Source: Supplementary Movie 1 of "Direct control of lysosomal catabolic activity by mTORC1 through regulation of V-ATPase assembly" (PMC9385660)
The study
The authors ask how the amino acid sensor mTORC1 affects the breakdown of endocytosed proteins in lysosomes of cultured mammalian cells. One part concerns the V-ATPase, a proton pump made of a peripheral V1 domain, which hydrolyses ATP, and a membrane-integral Vo domain, which passes protons into the lysosome.

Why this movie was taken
It is part of a live imaging assay that follows the V1 domain over time. SV40 large T-immortalised mouse embryonic fibroblasts express the V1 subunit V1B2 fused to mNeonGreen. Torin 1 (400 nM), an mTOR kinase inhibitor, was added at the onset of the movie. Single panel, one channel shown in grey: brightness reports V1B2-mNeonGreen. No lysosome or nuclear marker is shown. Confocal microscope, live at 37 °C. The printed counter runs from 00 to 135 over 10 frames, so about 15 units per frame; the unit is not printed but is probably minutes. No scale bar.

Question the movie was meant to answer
Does the distribution of V1B2-mNeonGreen within the cells change after torin 1 is added, and if so how and when?

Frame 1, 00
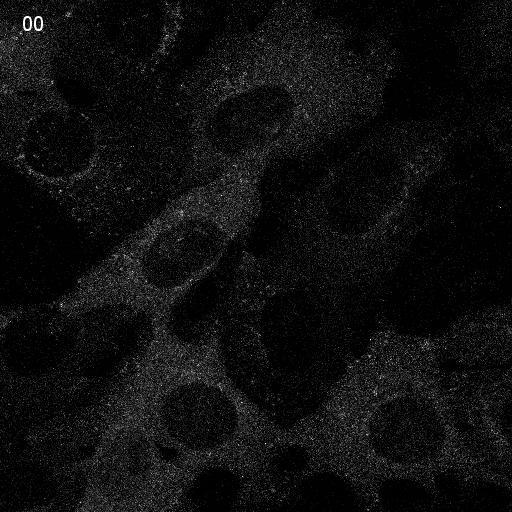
These fibroblasts acidify their lysosomes with the V-ATPase, which works only when its two halves are joined: V1, on the cytosolic side, hydrolyses ATP and drives rotation that lets Vo carry protons across the membrane. In yeast and mammalian cells, V1 can detach and wait in the cytosol, so reversible assembly sets pump activity without new synthesis. V1B2 is part of the catalytic hexamer, so its mNeonGreen tag reports where V1 is: an even haze for free V1, dots for V1 concentrated on membranes. mTORC1 sits on lysosomes and signals that amino acids are plentiful; torin 1 blocks its kinase, and the movie asks whether V1 then relocates.

At the start, with the drug just added, most visible V1B2 appears to be cytosolic. It fills the cell bodies almost evenly and is depleted from the oval nuclei, as expected for a large complex or its partly assembled subunits. A few faint specks lie beside some nuclei, notably in the dimmer cells at upper left, so a minor pool may already be on lysosomes or other acidic organelles, though detector noise hides weak dots and no lysosome marker confirms them. Cells differ in brightness, probably through unequal expression of the fusion, so each cell is best compared with itself.

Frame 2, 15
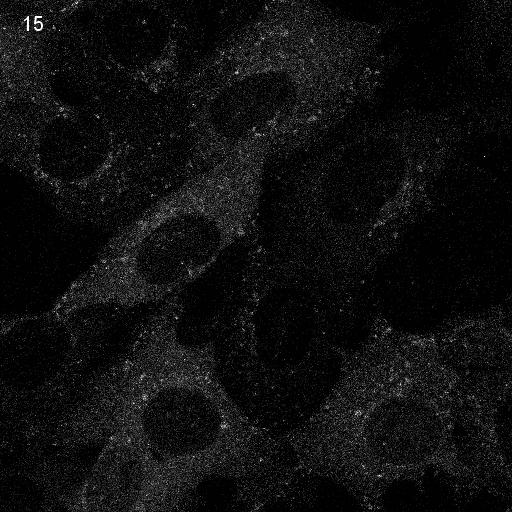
V1 has begun to move from the cytosol onto discrete structures, probably lysosomes, within the first interval after torin 1. Small V1B2 dots now stand out around the nuclei of several cells that looked nearly smooth before, including the upper bright cell and the two lower ones, and a few lie toward cell edges. The haze still dominates, so only a fraction of V1 has relocated.

If the counter is in minutes, this favours recruitment of existing V1 to Vo already in the membrane. Torin 1 blocks mTOR within minutes, whereas the TFEB-driven synthesis of lysosomal proteins that follows mTORC1 inhibition generally takes hours. Lysosomes gathering near the nucleus, as they do in starved cells, could sharpen dots too, but would not by itself draw V1 out of the cytosol. The nuclei have shifted slightly, so a small focus change may add to the effect; dots appearing in several cells at once make noise alone unlikely.

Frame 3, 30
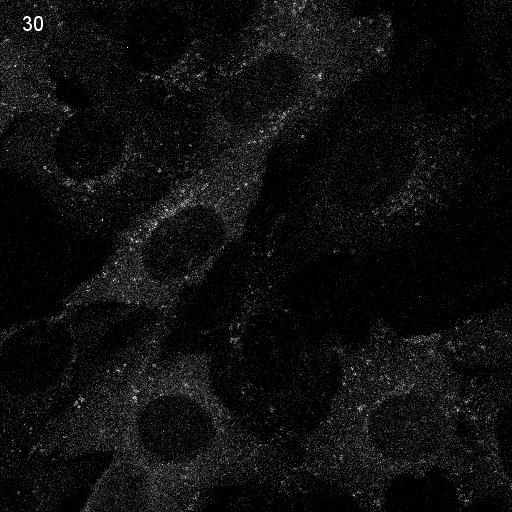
V1 keeps gathering on membranes, and a cell that lagged now joins in. The elongated central fibroblast, whose cytoplasm beside the nucleus was mostly smooth haze at 15, now carries a string of V1B2 dots along one flank of its nucleus and scattered dots toward its tapering end. The cell above it shows a similar row beside its nucleus, and small clusters stand out in the lower cells. The haze remains strong everywhere, so the shift is still partial, and the cells respond unevenly.

The dots crowd near nuclei, where lysosomes often collect along microtubules, which fits V1 docking on Vo already in lysosomal membranes. Each dot probably marks an organelle carrying many pumps, since single complexes would be lost in this noise. The nuclei and cell edges have moved again, so organelles drifting into the focal plane could explain individual dots, but less easily the repeated increase across cells. Whether these pumps are acidifying lysosomes cannot be read from V1 position alone.

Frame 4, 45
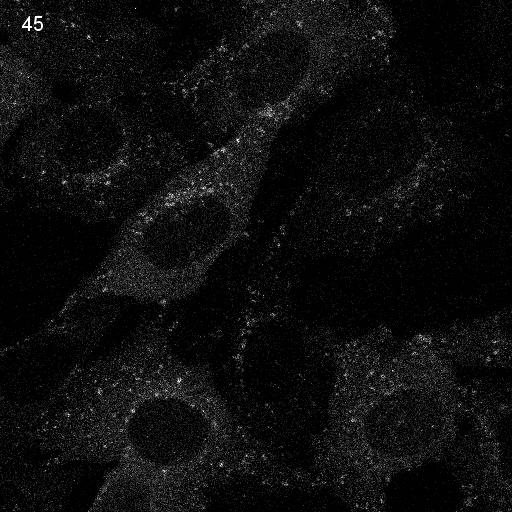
V1 is concentrating further on membranes, and its dots now look like separate organelles. In the lower left fibroblast, dots that were few at 30 now pepper the cytoplasm on one side of the nucleus and dot its rim. The elongated cell keeps its perinuclear row, now coarser clumps, while the cytoplasm on the opposite side of the nucleus stays smooth. Such uneven placement fits V1 collecting on organelles better than aggregating throughout the cytosol, though no marker shows where the organelles lie.

Dim cells are informative: the one beside the elongated cell now shows a chain of dots leading to and along its nucleus, over little haze. Bright cells keep a strong haze, perhaps because tagged V1B2 made in excess lacks partner subunits or free Vo to dock on; that is a guess. Coarser dots could mean more V1 per lysosome, lysosomes clustering or fusing, or a slight focus shift. Haze is about a tenth weaker than at 30 in the elongated and lower left cells, as docking predicts, but bleaching could do that too.

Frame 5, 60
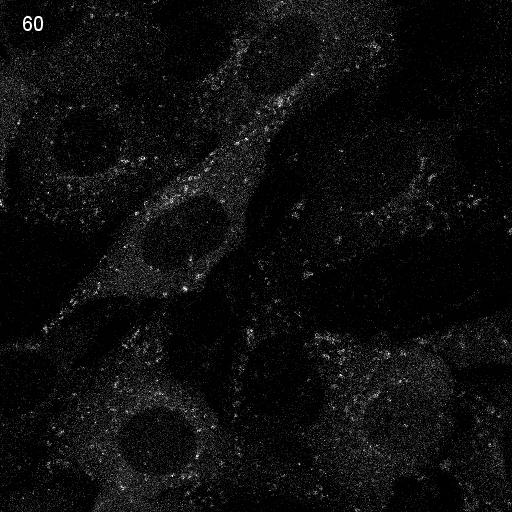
V1-bearing organelles now occupy more of each cell. In the elongated fibroblast, the cytoplasm that was smooth at 45 has gained several bright V1B2 dots between the nucleus and the nearby cell edge, while the row on the opposite flank persists and the tapering end carries a denser string. Lysosomes travel along microtubules, so these dots could be organelles that moved in already loaded, or resident ones that have since gathered enough V1 to show. Frames 15 units apart cannot separate the two.

The dim cells, with little haze to hide dots, now show compact clusters beside the nucleus and farther out, and a cluster has formed at the edge of the lower right cell. Clustering suggests neighbouring organelles grouping, though they may not be fusing. Haze still fills the bright cells, so much tagged V1 remains cytosolic. The lower right nucleus stands out less, probably a focus shift, so this is weak evidence for cytosolic depletion.

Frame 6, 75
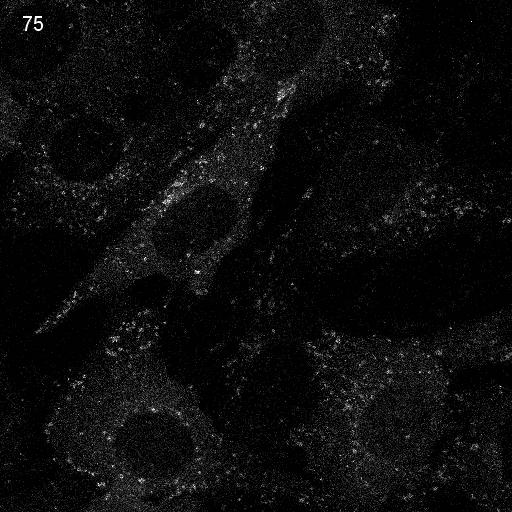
V1-bearing organelles are now regrouping, so much of this interval's change is rearrangement of organelles already loaded rather than a clear new wave of recruitment: dots are about as numerous as at 60. In the elongated fibroblast, the V1B2 row along one nuclear flank has drawn together into a dense, bright patch, and a string farther up, where this cell meets its upper neighbour, has become a compact clump. In the lower left cell, coarse clusters fill the extension pointing toward the elongated cell, while its main cytoplasm remains mostly haze with dots near the nucleus and cell edge. Lysosomes could be converging along microtubules, as in amino acid-starved cells, but no marker shows this, and torin 1 alone did not visibly change lysosome organisation in U2OS cells [PMC7078236].

The elongated cell is also changing shape: its tapering end is slimmer and its lower margin has drawn into a small lobe, which could crowd organelles passively. Haze has thinned by about a tenth in the elongated cell and both lower bright cells alike. Continued V1 docking would predict that, but so would bleaching, and with the dots barely increasing this interval cannot separate them.

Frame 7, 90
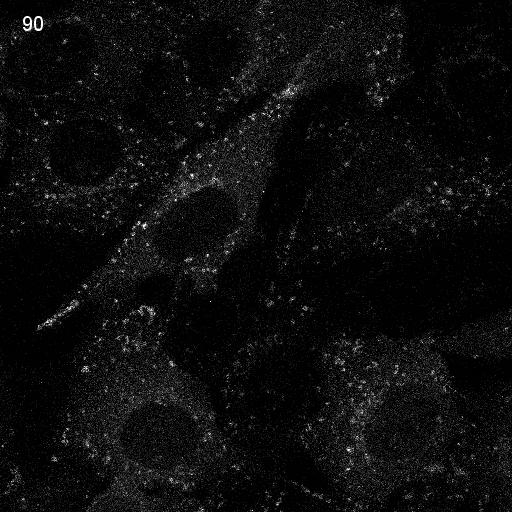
V1 loading resumes in this interval, while the organelles that carry it keep redistributing. V1B2 dots become more numerous and hold a clearly larger share of the fluorescence than at 75, most of all in the dim cell at left; the lower left cell is an exception, with slightly fewer dots. More V1 is probably docking, although at this stage new lysosomal proteins made through TFEB could begin to contribute if the counter is in minutes.

In the elongated fibroblast, the dense V1B2 patch beside the nucleus has broken up into separate dots along the cell's edge, so that grouping was not a lasting convergence on the nucleus, while the tapering tip now holds a bright, packed streak. Organelles probably move both ways along microtubules, although narrowing of the tip could also crowd them and focus may contribute.

In the lower left cell, clusters in the extension have rearranged into short arcs. These could be V1 on the rims of enlarged organelles or small lysosomes lined up side by side; the resolution cannot decide. Dots along the upper nuclear rim have faded, with others near the cell edge.

Haze persists in the brighter cells, so much tagged V1 is still cytosolic.

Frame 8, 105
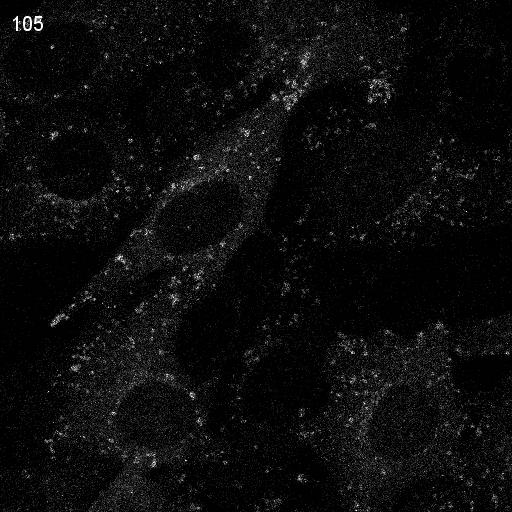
V1-bearing organelles are gathering into fewer, coarser groups, while the share of V1 in dots shows no clear rise over this interval. Where the elongated fibroblast meets its upper neighbour, the V1B2 clump has grown broader, and scattered dots near that neighbour's far edge have drawn into a compact, ring-like cluster, probably still inside the same cell. Along the elongated cell's flank, by contrast, the string of small dots has thinned to a few larger ones. Microtubule transport probably brings organelles together, though focus drift could hide some.

In the lower left cell, the arcs have dispersed. This weakens my reading of enlarged organelle rims and favours small lysosomes that were briefly lined up. Separate dots now ring much of its nucleus. Its extension now nearly abuts the elongated cell, so the clusters at that junction could belong to either.

The elongated cell's tip has retracted slightly, packing its organelles into a shorter streak. Haze persists in the brighter cells but is weaker than at the start, so V1 stays on membranes as its carriers move. One flat interval does not show that recruitment has finished.

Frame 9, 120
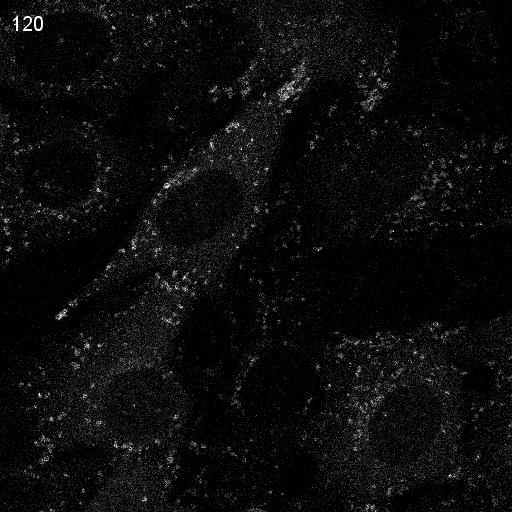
V1 is still accumulating on membranes two hours in, if the counter is in minutes: dots hold a larger share of the V1B2 signal than at 105, while haze thins a little more in the bright cells. The gain is modest and comes as the carrier organelles keep changing places. In the lower left fibroblast, the cytoplasm between nucleus and extension has become smoother haze, and V1B2 dots now lie mostly toward the cell margins and in a compact group at the extension's end. Outward transport along microtubules could do this, but this nucleus also stands out less, so a focus shift may have hidden some perinuclear dots.

Other cells do not share that direction. Dots border the nuclei of the dim cells at left and lower centre, and the elongated cell has tightened the bright row along its nuclear flank. The ring-like cluster beside the upper neighbour's far edge has opened into a loose band, so groups form and dissolve rather than coarsening steadily. Persistent haze in the brighter cells shows that much tagged V1 remains cytosolic even under prolonged torin 1.

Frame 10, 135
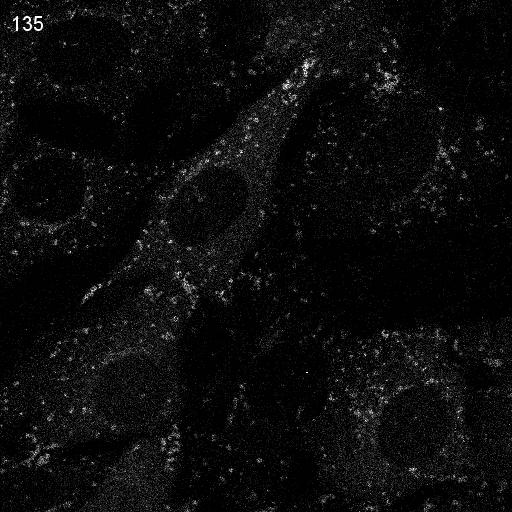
V1 stays on membranes through the last interval, with at most a slight further gain, while its carrier organelles keep moving with the cells. The elongated fibroblast has pulled its tip back further, and V1B2 dots still line the shortened process. Its flank row has loosened into finer dots, whereas organelles where it meets the lower left cell have lined up along the contact. The band beside the upper neighbour's far edge has packed into a clump again, so grouping remains reversible. The dim left cell has drawn away from the cell above it, opening a gap, and dots still ring its nucleus and dot the cytoplasm that reaches toward the elongated cell.

A few dots look hollow, notably in the lower left cell's extension, as V1 on the limiting membrane of a larger organelle would, though noise makes this tentative.

Overall, V1B2 went from mostly haze to haze plus many organelles, starting within 15 units and continuing past 60, so the share in dots is highest in these last frames. The early onset favours assembly of existing V1 onto Vo; the late gains could also include newly made protein. Lasting haze shows the shift is partial; without an untreated control or lysosome marker, this movie alone cannot prove the cause, the organelle's identity or increased acidification.

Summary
The V-ATPase pumps protons into lysosomes only when cytosolic V1 is joined to Vo in the membrane, so cells can adjust pumping by moving V1 between the two places. Here V1B2-mNeonGreen reports where V1 is. At 00, as torin 1 was added, V1B2 was mostly an even cytosolic haze excluded from nuclei, with a few faint specks. By 15 (units probably minutes), small dots stood out in several cells. By 30, rows of dots lined nuclei, and through 45 and 60 they became brighter, more numerous and more separate. The gain did not stop there: 60 to 75 was mostly regrouping, but the share of V1B2 in dots rose again by 90 and by 120, and was highest at 120 to 135. Dot number levelled off at about 90, so the later gain came from larger, brighter dots. Haze fell by about a fifth to a third in the four cells followed, yet remained at 135, so relocation was partial. The early onset favours recruitment of existing V1 over TFEB-driven synthesis, which generally takes hours, though new synthesis could contribute to the late rise.

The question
Yes, the distribution changes: V1B2 goes from mostly diffuse to diffuse plus many discrete dots, probably lysosomes. Comparing 00 with 15 and 30 shows the onset; 60, 90 and 135 show that it keeps growing, more slowly, with no firm plateau. The movie answers whether and when clearly, at 15-unit resolution, but how only partly. Dots gained while haze faded, as transfer from cytosol to membrane predicts. In the paper's companion movie, where starved cells were given amino acids again, the reverse happened: dots held for about 30 units and then faded to about half their share, while haze did not decline over 20 frames. Time under the microscope therefore does not by itself create dots, and bleaching is a less likely reason for the haze loss here, if imaging settings were alike. Focus drift still affects single cells, notably the lower left one late on. Without a vehicle control, lysosome marker or Vo signal, this movie cannot prove that torin 1 caused the shift, that V1 joined Vo, or that acidification rose. Other work is divided: starvation-induced assembly was reported to be independent of mTORC1 [PMC6053528], and torin had no effect on V-ATPase assembly or lysosomal pH in fed rat kidney fibroblasts [PMC11151095], whereas torin 1 lowered lysosomal pH in another study [PMC8976005].

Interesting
1. V1-bearing organelles group reversibly. The cluster near the upper neighbour's far edge was compact at 105, looser at 120 and packed again at 135, so mTOR inhibition need not drive steady perinuclear gathering here; torin 1 did not change lysosome organisation in U2OS cells either [PMC7078236]. I am fairly sure of the regrouping, less of its cause. Faster 3D imaging with LAMP1 and nocodazole would test microtubule transport.

2. Cells keep different amounts of haze. Bright cells may make more tagged V1B2 than their partner subunits or free Vo can accept. The difference is clear; the explanation is a guess. Endogenous tagging, or relating each cell's bound fraction to its expression, would test it.

3. The elongated fibroblast's tip first slimmed, then retracted between 75 and 135, keeping V1-bearing organelles packed inside. Torin 1 also blocks mTORC2, which influences actin in other cells, but ordinary migration could do this. The retraction is clear in one cell; a drug effect is speculative. Vehicle-treated and Rictor-deficient cells would help separate these explanations.

